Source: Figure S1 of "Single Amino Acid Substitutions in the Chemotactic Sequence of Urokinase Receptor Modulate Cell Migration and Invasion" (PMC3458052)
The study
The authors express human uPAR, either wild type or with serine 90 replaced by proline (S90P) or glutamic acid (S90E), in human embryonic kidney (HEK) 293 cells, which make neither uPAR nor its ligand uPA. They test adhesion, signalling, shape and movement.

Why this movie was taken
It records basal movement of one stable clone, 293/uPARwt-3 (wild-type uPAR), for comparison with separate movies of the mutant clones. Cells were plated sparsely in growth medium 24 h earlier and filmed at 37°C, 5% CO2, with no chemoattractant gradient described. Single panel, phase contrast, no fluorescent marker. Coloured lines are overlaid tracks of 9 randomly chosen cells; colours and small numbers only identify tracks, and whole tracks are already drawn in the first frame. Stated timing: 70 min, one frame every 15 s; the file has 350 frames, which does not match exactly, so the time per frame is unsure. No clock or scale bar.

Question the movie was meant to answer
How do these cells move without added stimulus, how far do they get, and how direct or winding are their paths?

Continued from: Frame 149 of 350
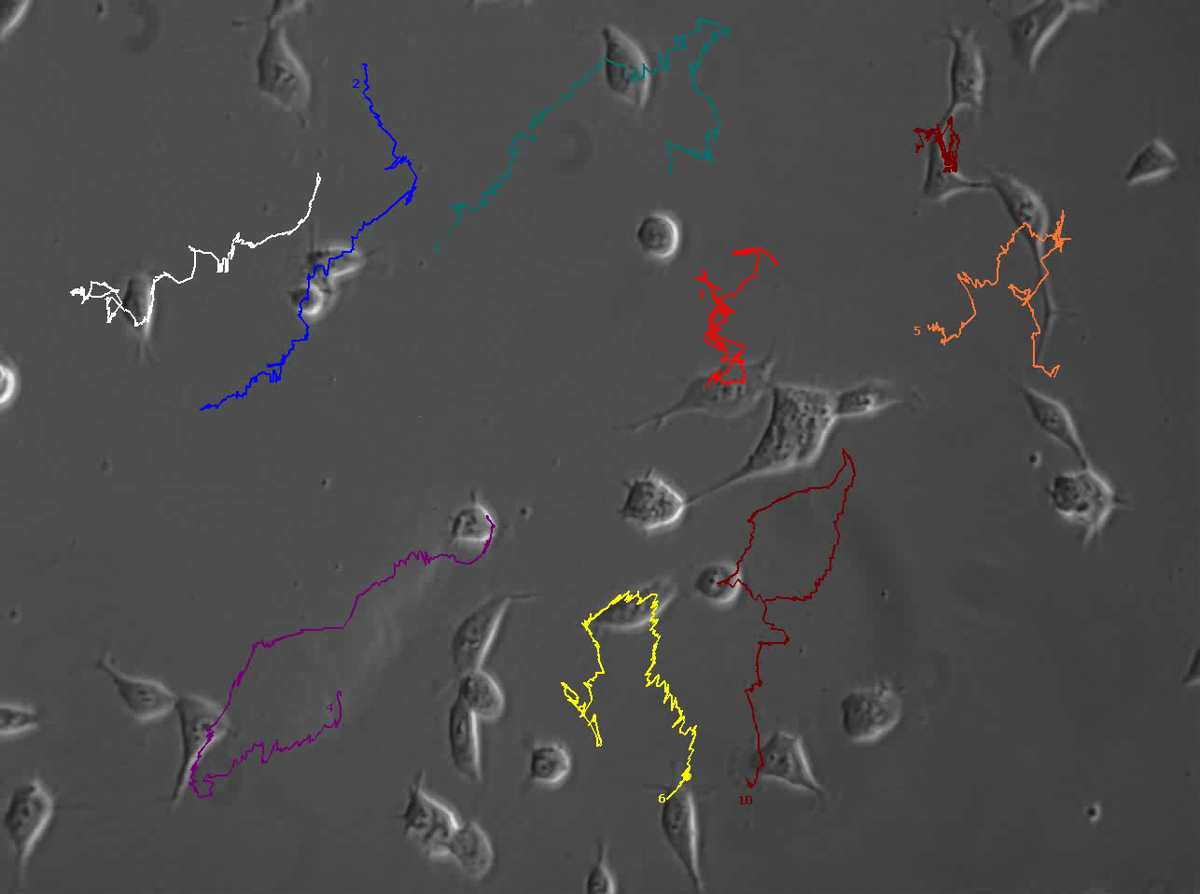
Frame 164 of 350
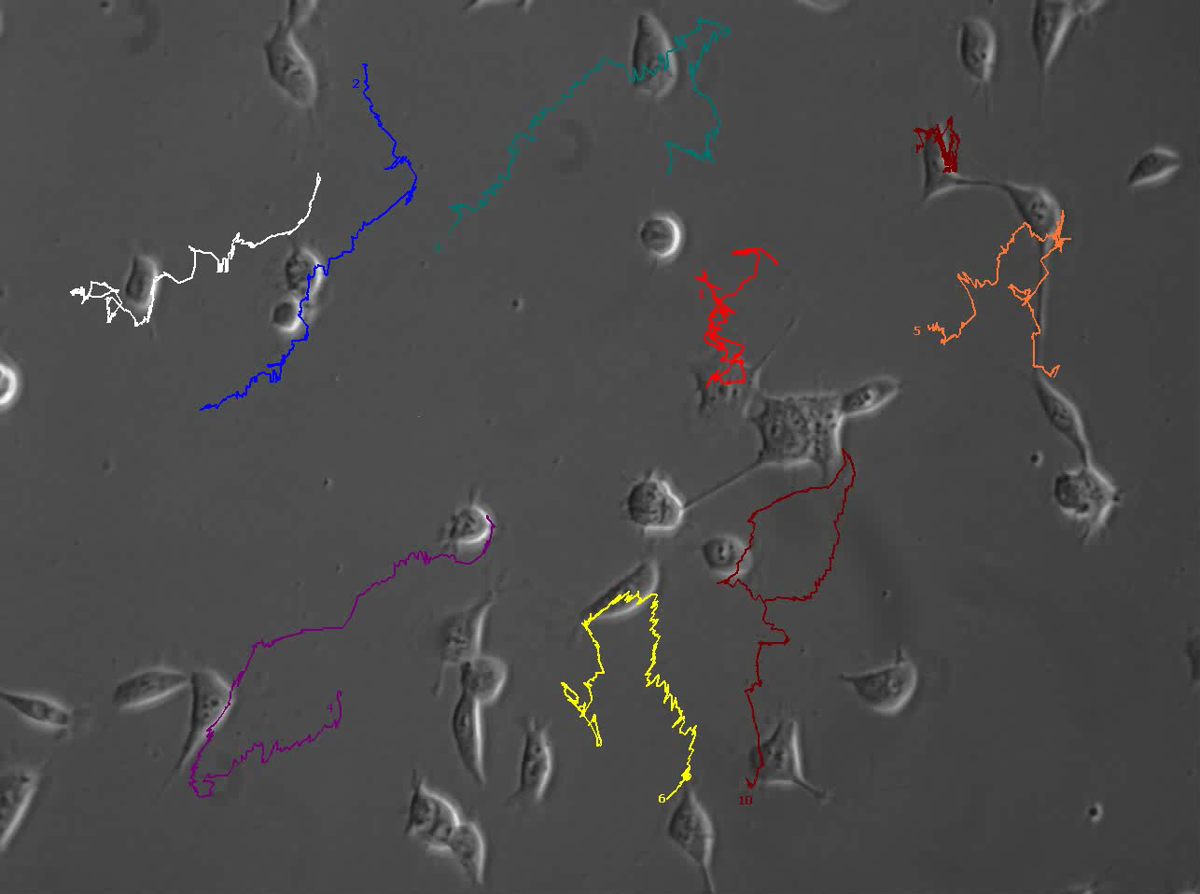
Cells 6 and 10 meet again and let go, a full contact-and-release cycle. Cell 10 spreads from its rounded state into a teardrop joined to cell 6 by a short bridge, which holds through most of the interval and then parts abruptly. Cell 10 rounds and shifts away while cell 6 shortens and thickens, recoil on both sides that suggests the contact carried tension. Retraction after collision, as in contact inhibition of locomotion, could look similar.

The short-track cell loses its upper neighbour, which draws in its tail and becomes a free oval, yet it stays linked to cell 5 and in place, so one remaining link or its own sedentary habit may hold it. The jagged-track cell withdraws its long tail into a compact, spiny body with little travel. The broad cell spreads into a square sheet, its strand to the star-shaped cell intact.

Respreading is equally visible: the round cell below cell 6 elongates again, and the rounded cell near cell 10's start regains a broad front with a tail, probably by renewed actin protrusion.

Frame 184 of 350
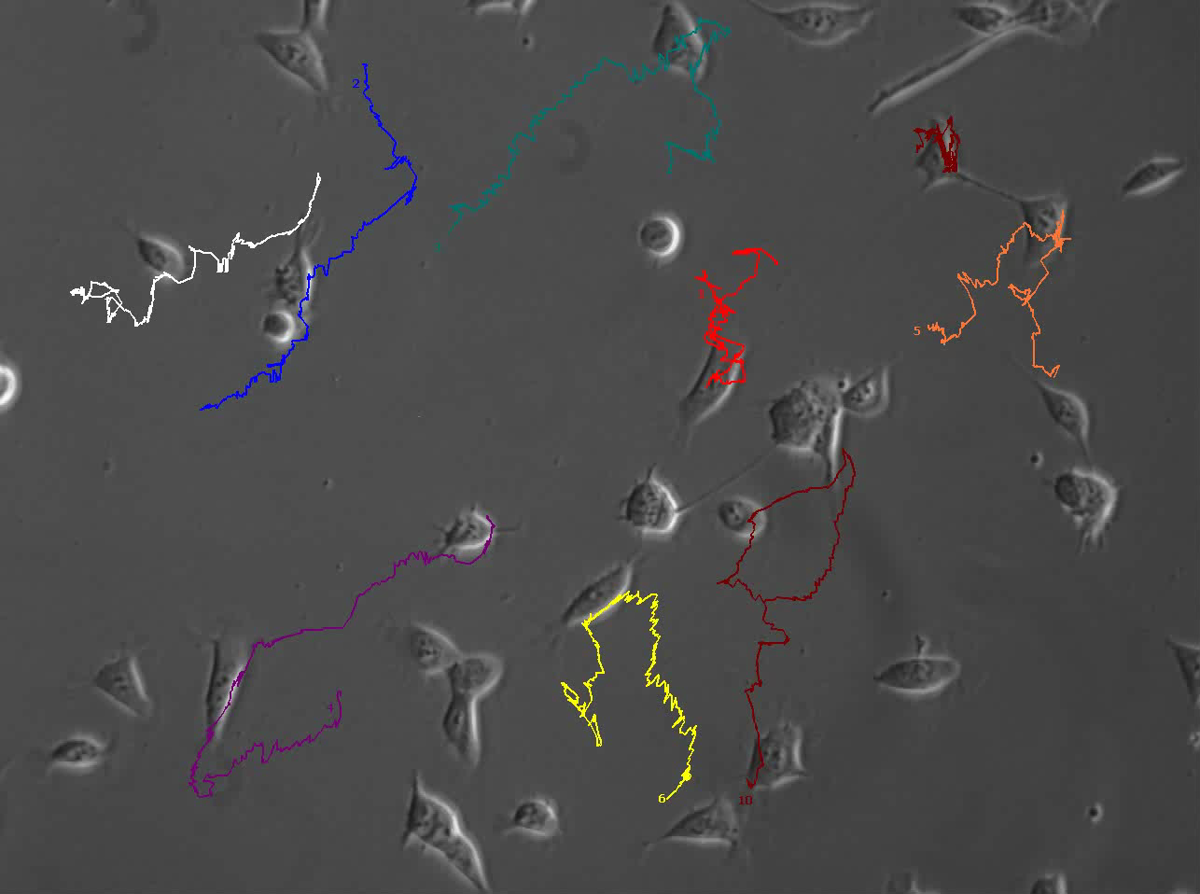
The cells once more trade attachments for compactness, and the jagged-track cell shows that release can also reset the body axis. It first spreads into a triangle bridging to the broad cell, its edges curved under tension, then late in the interval lets go and narrows into a free spindle. The broad cell draws in on that side, and its strand to the star-shaped cell lengthens and thins without breaking, so this tether yields as well as holds.

Cell 5 withdraws its long lower tail but keeps its link to the short-track cell, now thinner. Cell 4's neighbour detaches early, rounds, then respreads into a triangle, while cell 4 stays elongated and advances, probably on continued actin protrusion at its front. The small cell below cell 6 rounds quickly and stays round, with no division visible.

Cell 10 creeps away from cell 6 while still compact, so steady travel does not require wide spreading. The long rod crossing the field is drifting material, not a cell process.

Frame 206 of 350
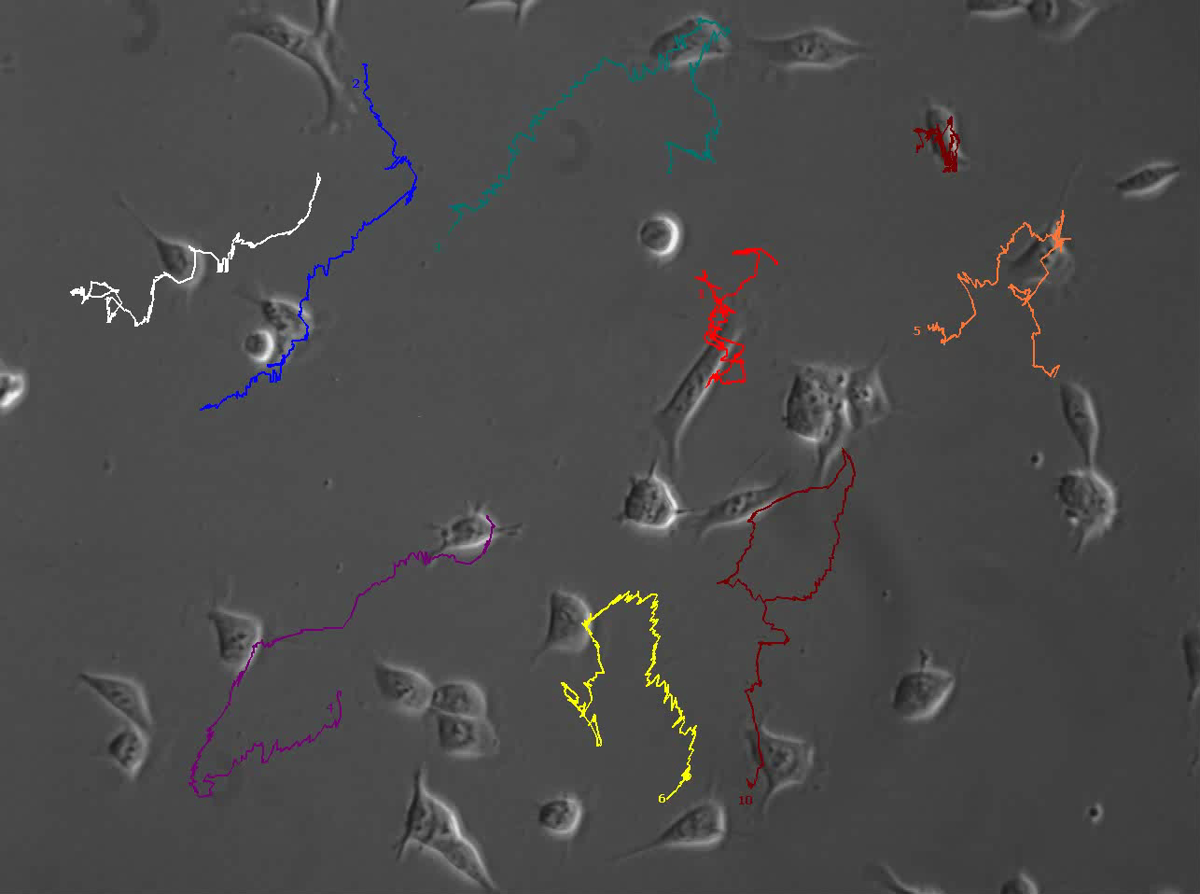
The star-shaped cell loses its long-lasting strand to the broad cell early in this interval, yet stays where it is. The strand parts close to the star-shaped cell just as cell 10 moves against it, and its remainder then runs from the broad cell to cell 10, so cell 10 may have broken or captured it. That the cell stays put weakens my tethering explanation, and low intrinsic motility or firm substrate adhesion now looks likelier. The test is not clean, because cell 10 then respreads from an oval into a spindle and meets the stub left on the star-shaped cell. The short-track cell gives cleaner evidence: its link to cell 5 fails partway through and it shortens in place, so losing partners does not make it migrate.

Cells 4 and 6 do travel. Cell 4 gradually pulls in its rear behind a widening front, while cell 6 moves on and changes from spindle to wedge, probably as protrusion shifts to a new side at a bend in its path. Cell 2 compacts as it advances, and the rounded cell ahead moves with it, perhaps pushed because it is weakly attached. The small cell below cell 6 briefly spreads, shifts sideways and rounds again, showing how quickly this cycle can reverse.

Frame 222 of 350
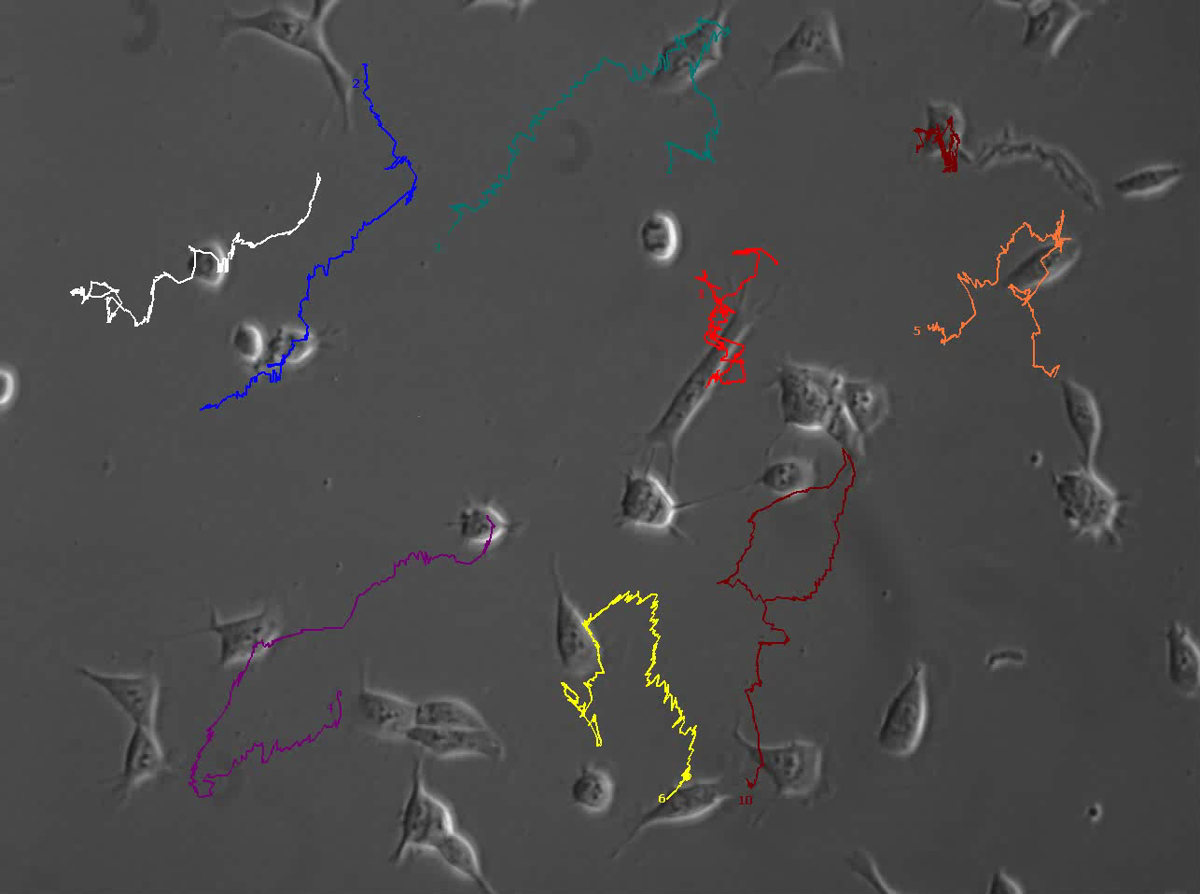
The round cell above the jagged-track cell, the former teardrop, is in mitosis and passes into anaphase. The single dark band across its middle splits at about frame 212, and two dark bars draw apart to opposite ends while the sphere lengthens into an oval. The bars are most likely separating chromosome sets, dense enough to show in phase contrast; no furrow is visible yet.

Other cells keep switching between gripping and releasing the dish, and cell 6 shows how that reverses polarity. Its lower tail shortens first, then a long process appears on the opposite side as the body slides slightly the other way, so this process probably acts as a trailing tail for the next leg of its path. Cell 10 stretches its contact with the star-shaped cell to a fine thread and moves toward the broad cell as a short oval. The star-shaped cell again stays put, supporting low intrinsic motility over tethering, even as the jagged-track cell's lower tip reaches it.

Cell 3 gains little ground; the spindle touching it from the side draws its tapered process back into a triangle late on. Cell 2 gathers its ragged edge and moves alongside the rounded cell. The small cell below cell 6 also shifts while round, so substantial spreading is not required.

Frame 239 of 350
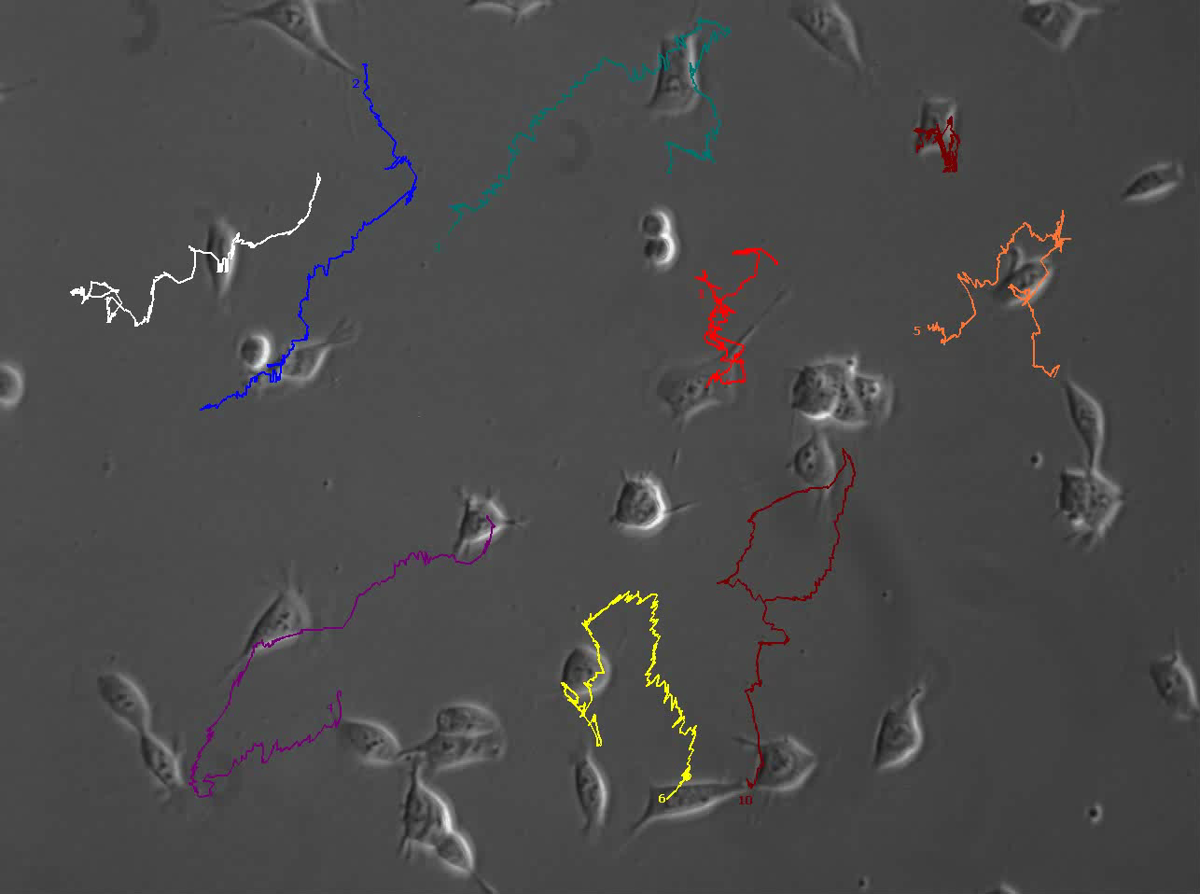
The mitotic cell above the jagged-track cell divides. About 17 frames after its chromosome bars began to part, its midzone pinches inward, and the furrow deepens within roughly four frames (about 229 to 232), leaving two small, still-rounded daughters end to end. An actomyosin ring tightening between the chromosome sets is the expected driver; the final cut is not resolved. In HeLa cells the ring protein anillin is enriched at the furrow 5–9 min after anaphase onset (PMC5230765), so a finished furrow after about 5 min, as 15 s per frame would give, is quick and again hints at a longer interval.

Cell 6 draws in its upper process early and then moves down its track as an oval, supporting the trailing-tail reading. The jagged-track cell shortens steadily toward its lower end, spreads there as a flat fan and finally frees its lower tip from the star-shaped cell, leaving a thin tail above. Cell 10's thread to the star-shaped cell also goes as cell 10 reaches the broad cell's group; the star-shaped cell still stays put.

Cell 2 and the small cell below cell 6 respread into elongated shapes without dividing, so rounding alone does not mark mitosis here.

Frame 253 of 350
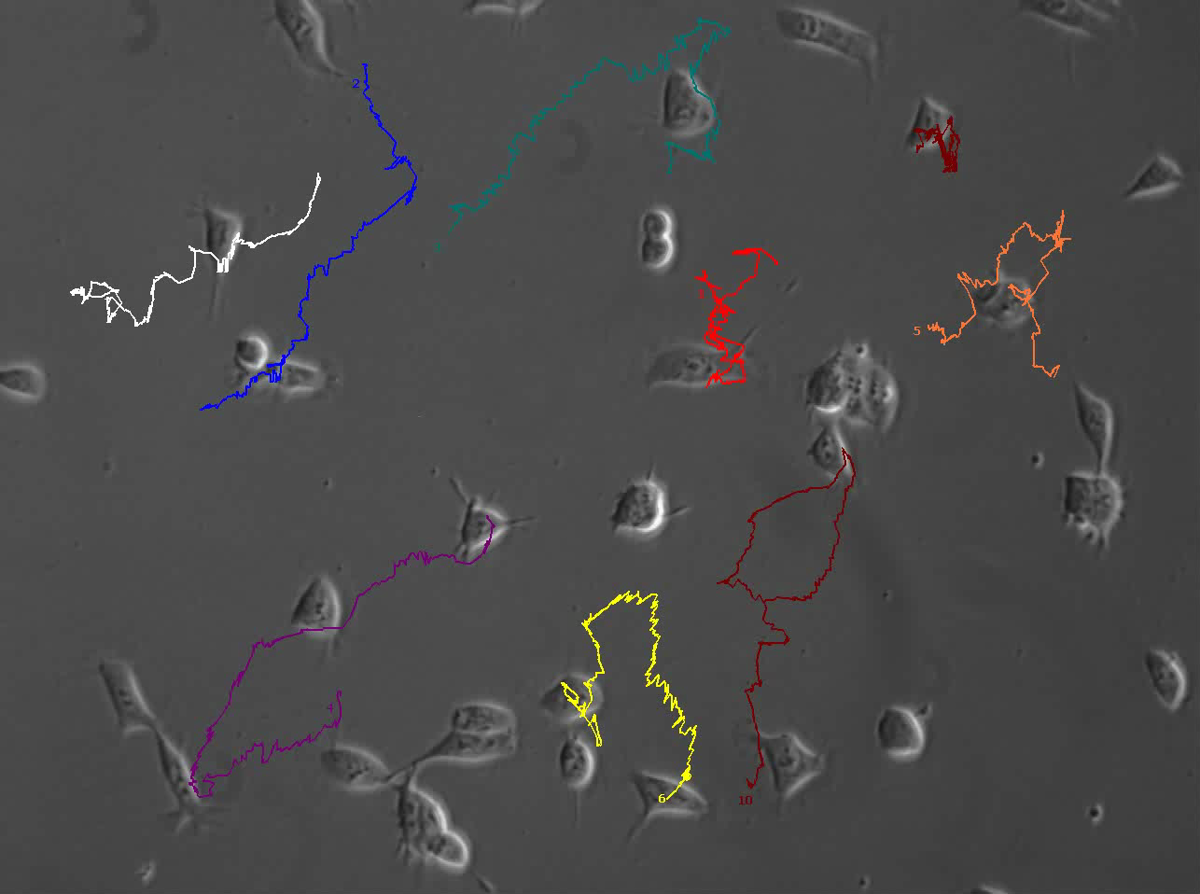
The cells keep converting stretched shapes into compact ones, but not all by the same process. The spindle below the track ends of cells 6 and 10 loses its bridge to the flat neighbour early, then shortens into a wedge; the flat cell stays broad, so recoil is mostly one-sided. This fits tension outlasting adhesion, probably myosin-driven. The cell to the right instead loses its corners on the spot and swells into a smooth dome, and the small cell at the outer end of the lower-left pair begins to round in the same way. Such rounding without travel could be preparation for mitosis, though no chromosome band is visible yet.

Cell 4 shows productive release: it gathers its ragged rear gradually and advances along its track as a compact triangle. Cell 2 also draws in its tail, but gains little ground. The jagged-track cell loses its lower tail and shortens the upper one, lengthening across its former axis, as expected if protrusion shifts once old anchors fail. Cell 5 flattens as it moves down the next leg of its path, while cell 6 respreads. The broad cell has compacted into a dome beside its flat neighbours.

The new daughters remain paired and rounded, so post-mitotic spreading and separation have not yet visibly begun.

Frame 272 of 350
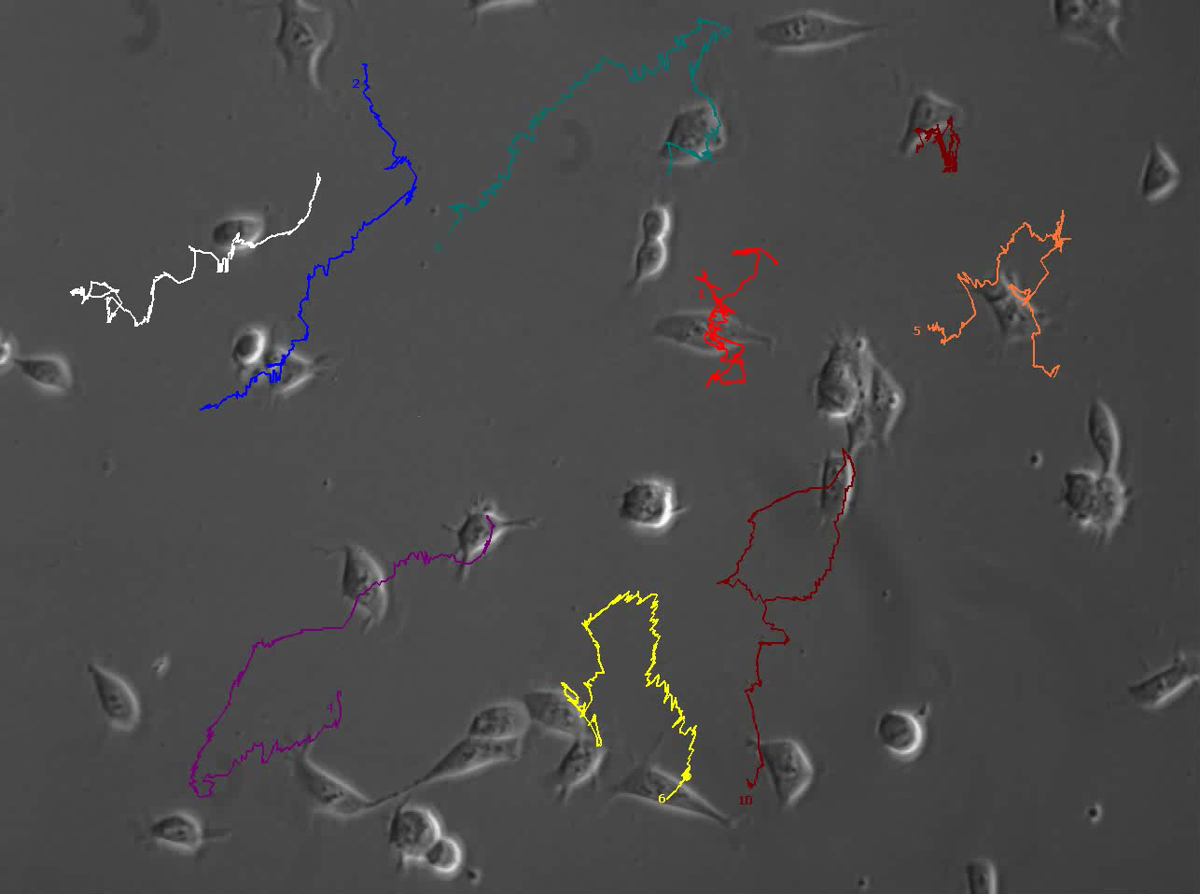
The lower daughter of the recent division now begins to respread, stretching out a tapered tip late in the interval, while its sister stays rounded and joined to it. This is the post-mitotic return to adhesion missing last time, and it probably reflects rebuilt integrin- and uPAR-vitronectin-type attachments with renewed actin protrusion. The two sisters are not in step. Meanwhile the cell to the right of cell 10's starting point and the small cell at the lower-left pair's outer end finish rounding into smooth spheres without travelling, which strengthens the idea that they are entering mitosis.

Cell 4 advances steadily along its path, turning from triangle to crescent with a broad, thin flank on its leading side, probably a Rac-driven lamella. The linked spindles it left behind part early, and this time both recoil: one shortens in place, the other rounds and slips away, suggesting that the link carried tension.

Cell 10 lengthens and backs out of the broad cell's group with a thin process still toward it, so contact may have redirected it. Cell 6 instead moves into touch with the neighbouring pair and stays, so collision does not always repel. The jagged-track cell shifts back on itself as a spindle, matching its winding path.

